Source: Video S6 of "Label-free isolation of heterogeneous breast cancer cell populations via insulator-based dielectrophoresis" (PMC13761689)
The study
The authors test whether insulator-based dielectrophoresis (DEP, force on cells in a non-uniform AC electric field), combined with sheath flow that focuses the sample stream, can separate two kinds of breast cancer cell from blood cells without antibody labels.

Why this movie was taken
It is the field-off ("EF is OFF") recording of the spike-in experiment, paired with a field-on one. Human cancer cells and donor peripheral blood mononuclear cells (PBMCs), mixed 1:1, flow left to right in low-conductivity buffer past triangular insulating PDMS structures (50 µm constriction) into a wider channel. Green: MDA-MB-231 (LifeAct-GFP); red: MCF-7 (cytoplasmic mCherry); blue: PBMCs (Calcein Blue). A bright-field-like background also shows the walls; the paper does not describe it, so faint greenish rings may not be GFP signal. Single panel, 50 frames. Colours were taken one after another, with about 2.6 s between frames of the same channel (stated for three-channel experiments); 10× objective. No clock; scale bar 100 µm.

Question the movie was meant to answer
With no electric field, where across the channel does each cell type travel after leaving the constriction?

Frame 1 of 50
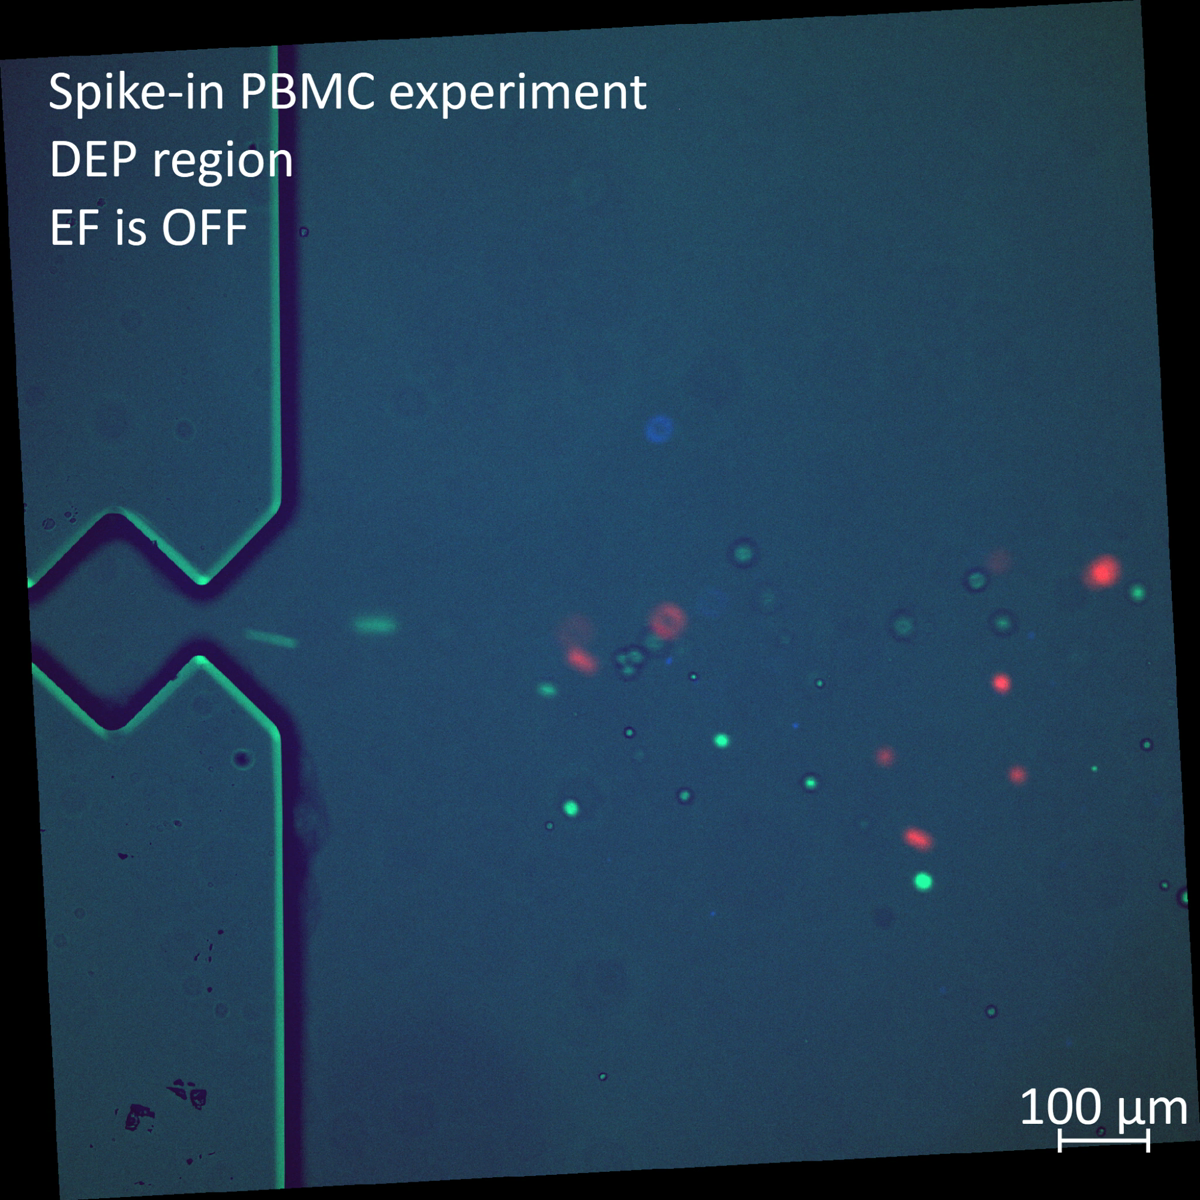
The cells in this system are passive passengers. Rounded, detached MDA-MB-231 and MCF-7 cancer cells and donor PBMCs are carried by fluid drag through a constriction into a wide chamber. LifeAct-GFP labels actin in MDA-MB-231, mCherry fills MCF-7 cytoplasm, and Calcein Blue marks the PBMCs, where retained dye normally implies an intact membrane. With the field on, a cell's size, membrane capacitance (raised by surface folds) and internal conductivity would set its DEP force. In other work, tumour cells are often larger and more folded than lymphocytes, which is the usual basis for separation. Here the field is off, so this recording tests where flow alone places each type.

Cells are already spread through the chamber. Objects just past the constriction smear into streaks while most farther downstream look rounder, as expected if flow slows where the channel widens. MCF-7 and MDA-MB-231 overlap in a broad fan, most of them on one side of the constriction axis, probably because of unequal sheath flow. One clear Calcein Blue ring lies on the opposite side, too few PBMCs to define their path. Blurred, ring-like cells suggest travel at different depths. Faint greenish rings may be unlabelled or dim cells, so I count only bright GFP as MDA-MB-231.

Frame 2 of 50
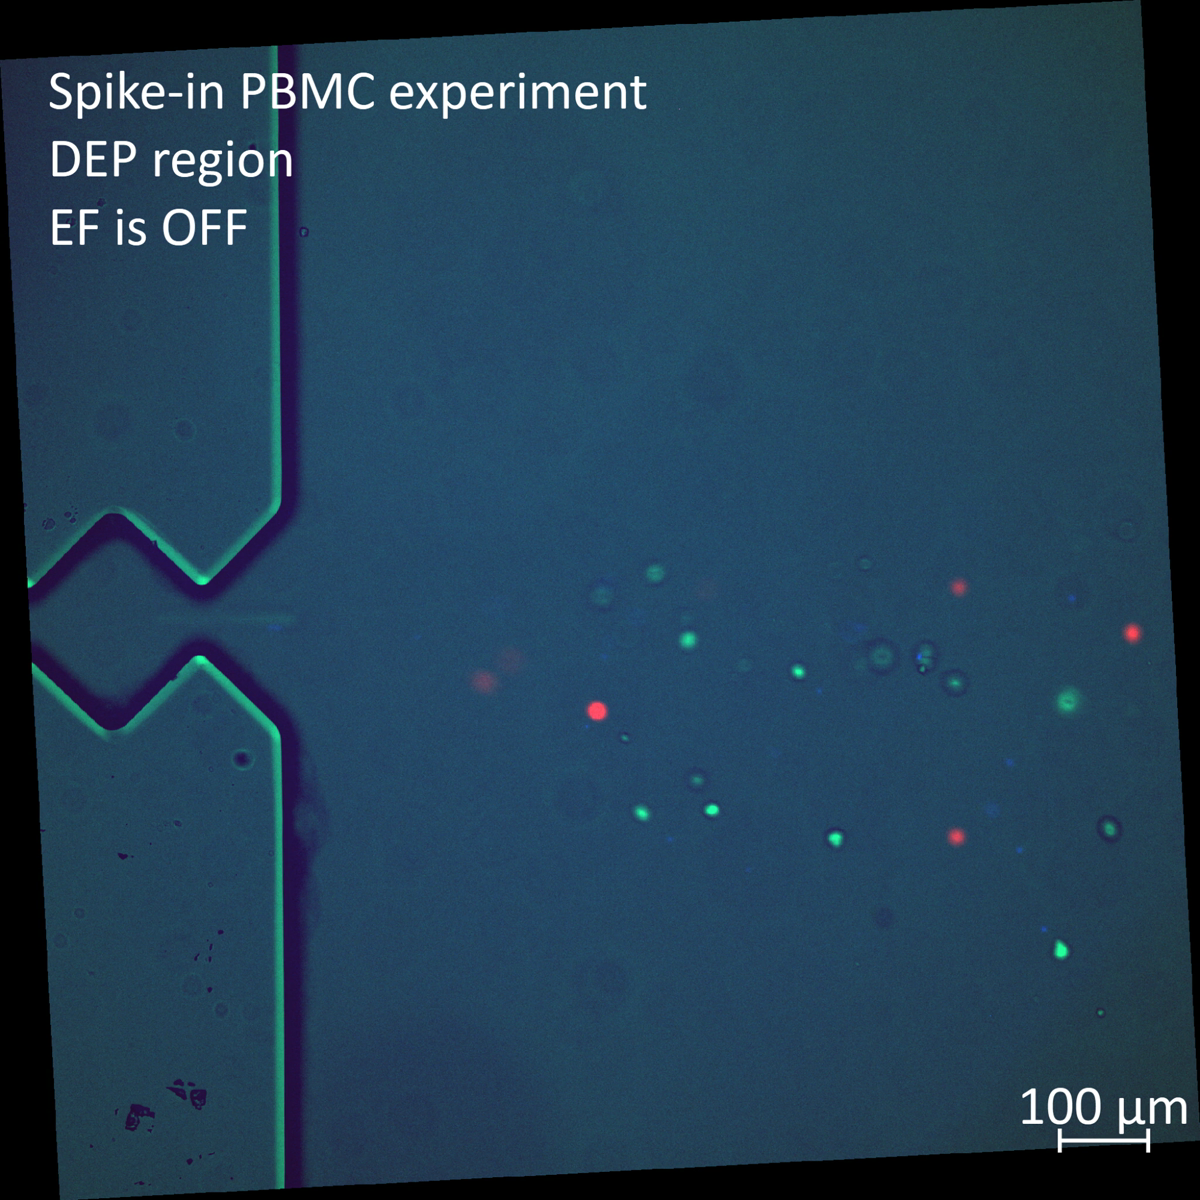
Flow has replaced the suspension: none of the bright cells can be confidently matched across the roughly 2.6 s gap, so cells probably cross much of this view between frames. A faint streak through the constriction, about 150 µm long, contrasts with nearly round cells downstream. This supports the earlier inference that cells shoot through the gap and slow as the channel widens.

The new arrivals repeat the pattern. Bright LifeAct-GFP MDA-MB-231 and mCherry MCF-7 cells still overlap, nearly all on the same side of the axis, with one dim MCF-7 slightly across it. The outermost bright cell is an MDA-MB-231 about 375 µm off-axis, so the fan is already wide. Because fresh cells take the same side, the offset looks like a persistent flow bias rather than a property of either cell type.

The Calcein Blue ring on the opposite side is gone. Faint Calcein Blue specks lie mostly among the cancer cells; they could be PBMCs, fragments or debris, so the PBMC path remains open. One speck overlaps a cluster, but sequential colour capture in moving fluid means this does not show contact.

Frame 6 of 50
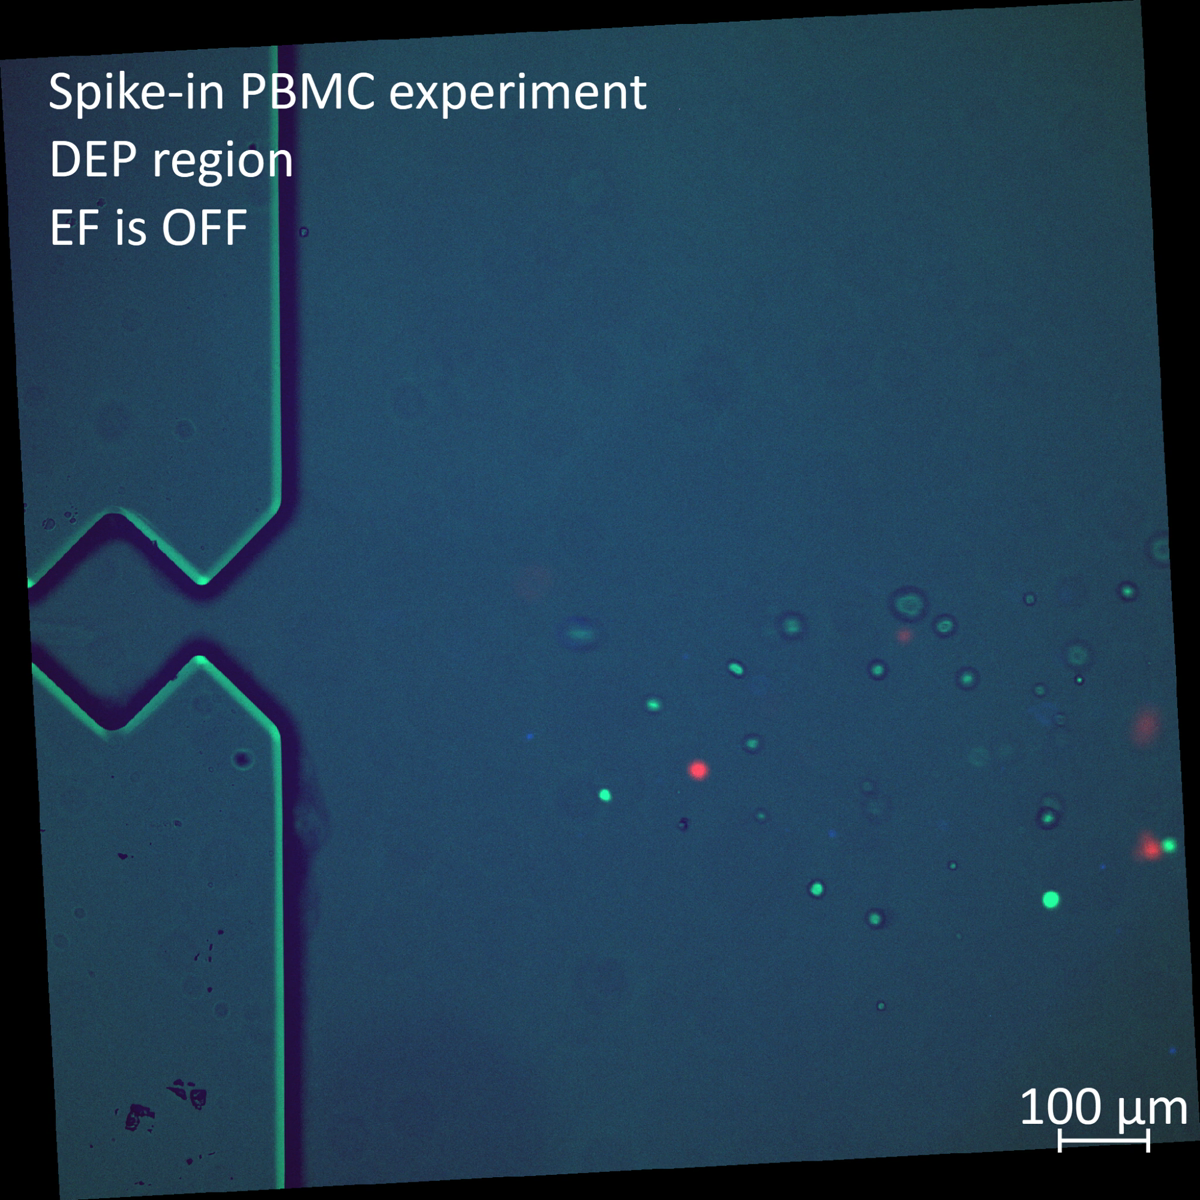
With no field to sort them, MCF-7 and MDA-MB-231 cells keep sharing one wandering stream. Over these four intervals each set of cells is replaced, and delivery is uneven: arrivals are sparse just before the current frame, then crowded, probably because the cells reach the gap irregularly. Several MCF-7 cells travelled on or just across the constriction axis midway through, beside an MDA-MB-231 cell at a similar height; now both types again lie mainly on the usual side. The one-sided offset is therefore a looser bias than I first described, and the MCF-7 excursion rests on too few cells to suggest type-specific steering.

The PBMC path becomes a little clearer. One bright Calcein Blue spot and a few blurred discs appeared near the axis, within the cancer-cell fan. Many specks are roughly 7–10 µm across, plausible for PBMCs, though debris remains possible. Their scarcity against a 1:1 mix may reflect weak dye or defocus, so faint rings could include undetected PBMCs.

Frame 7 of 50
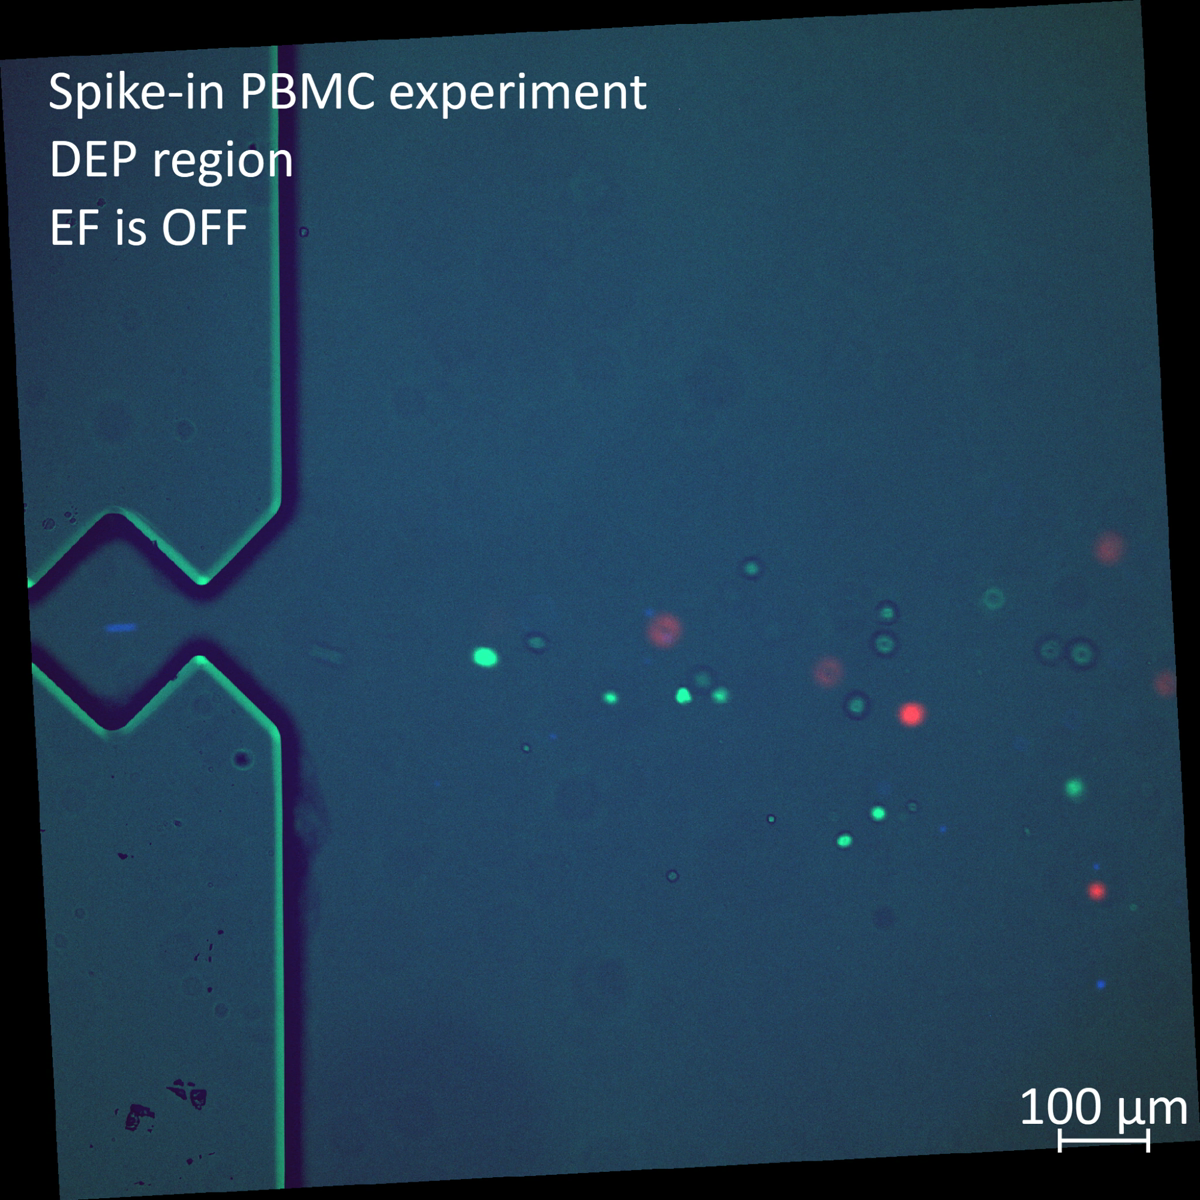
The flow carries all three labels into the same broad fan, and a probable PBMC is now caught on its way in. A Calcein Blue streak about 35 µm long lies near the axis in the pocket before the last constriction, while Calcein Blue specks in the chamber stay nearly round. Within one channel, this supports slowing after the expansion. The specks spread from near the axis to about 400 µm off it on the usual side, so sideways displacement probably develops after the gap, although one entry cannot prove this.

A fresh set of cancer cells has arrived. Bright LifeAct-GFP MDA-MB-231 cells all lie on the usual side, whereas MCF-7 cells range from that side to about 80 µm across the axis. Several MCF-7 discs are large, dim and ring-like, suggesting they travel at another depth where flow may differ; this need not mean type-specific steering. The faint Calcein Blue within one disc could be overlap, so it is not evidence of attachment.

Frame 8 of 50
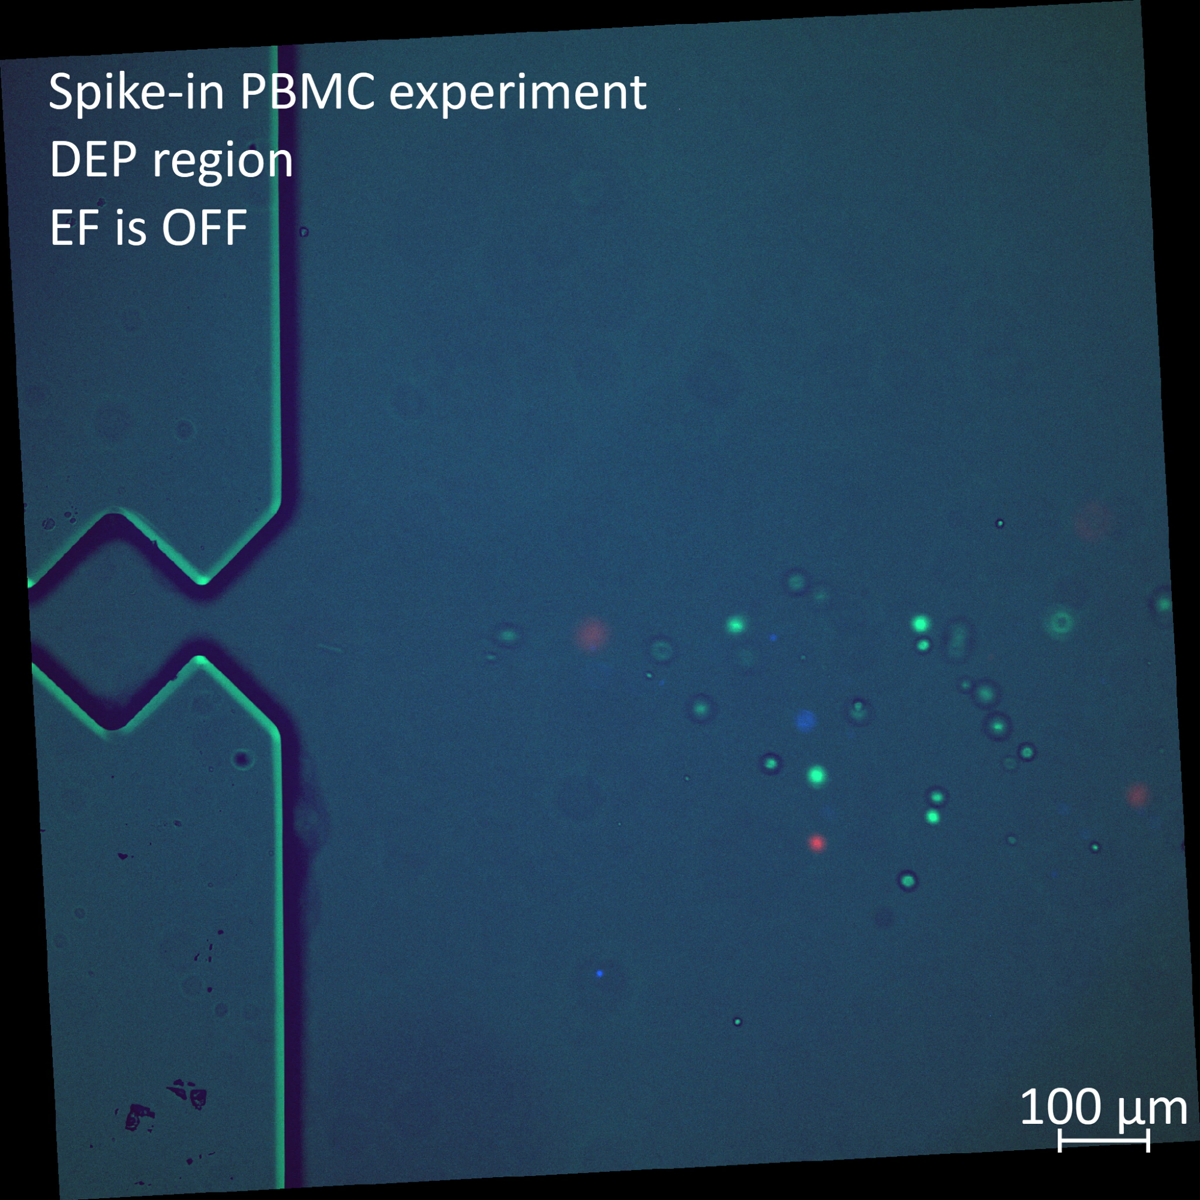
The flow again carries mixed cell types along shared paths, and this set weakens the hint that MCF-7 alone reaches the axis. Two bright LifeAct-GFP MDA-MB-231 cells now travel on the axis, while others lie up to about 220 µm off it on the usual side. MCF-7 cells cover a similar range, from one near the axis to one about 250 µm off it, plus a very dim, defocused cell about 110 µm across. Single sets hold too few cells to show whether the two lines differ.

A blurred Calcein Blue disc, probably an out-of-focus PBMC, sits among the cancer cells about 110 µm off-axis. A sharper Calcein Blue speck lies nearly 400 µm off-axis while still fairly near the expansion, outside the cancer-cell fan. It could be a PBMC or debris on an outer streamline, but does not establish a separate PBMC path.

One dim body is elongated across the flow, which forward motion blur would not produce; probably two cells overlap or adhere.

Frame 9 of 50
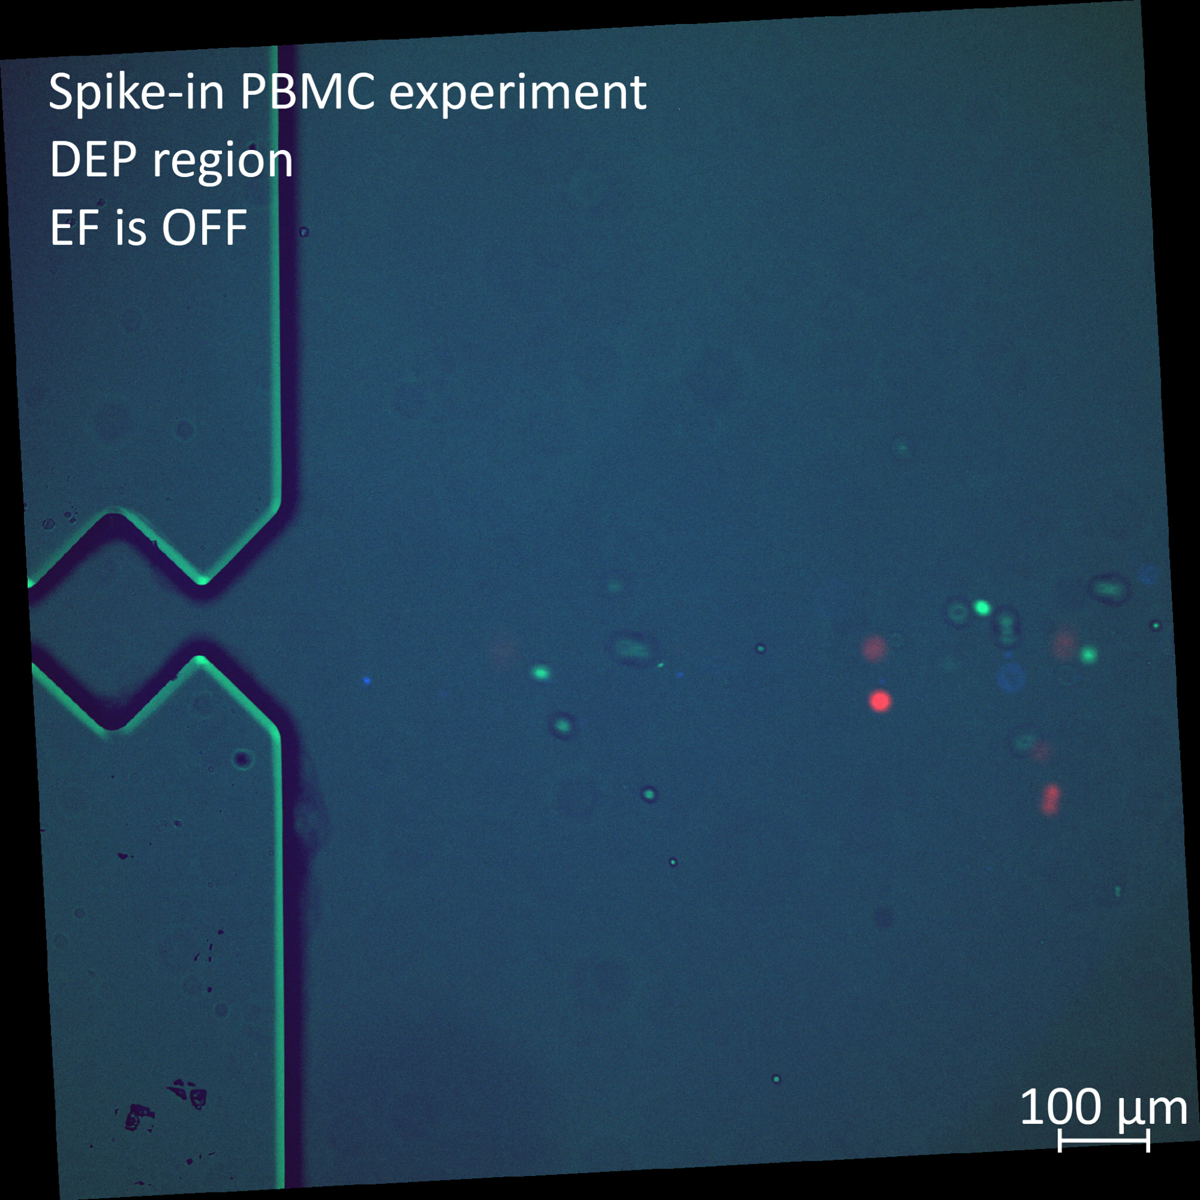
The flow has delivered a sparser set of cells, and with no field the cancer-cell types still share paths. Bright LifeAct-GFP MDA-MB-231 cells run from just across the axis to about 60 µm off it, while mCherry MCF-7 cells run from about 25 to 200 µm off it on the usual side. This is opposite to the earlier hint that MCF-7 favours the axis, which shows how far small sets swing without settling whether the lines differ.

The outermost MCF-7 signal is two-lobed and about 35 µm long, set across the flow. Both lobes appear in one channel, so it is probably a pair of cells, either adhering or overlapping in depth. In other work MCF-7 carry wild-type E-cadherin, whereas its promoter is hypermethylated in MDA-MB-231 (PMC6875428); a true doublet would feel a larger DEP force once the field is on.

A Calcein Blue ring, probably a defocused PBMC, travels about 65 µm off-axis among the cancer cells. A Calcein Blue speck lies similarly off-axis soon after the gap, suggesting sideways spread can begin early, though it could be debris.

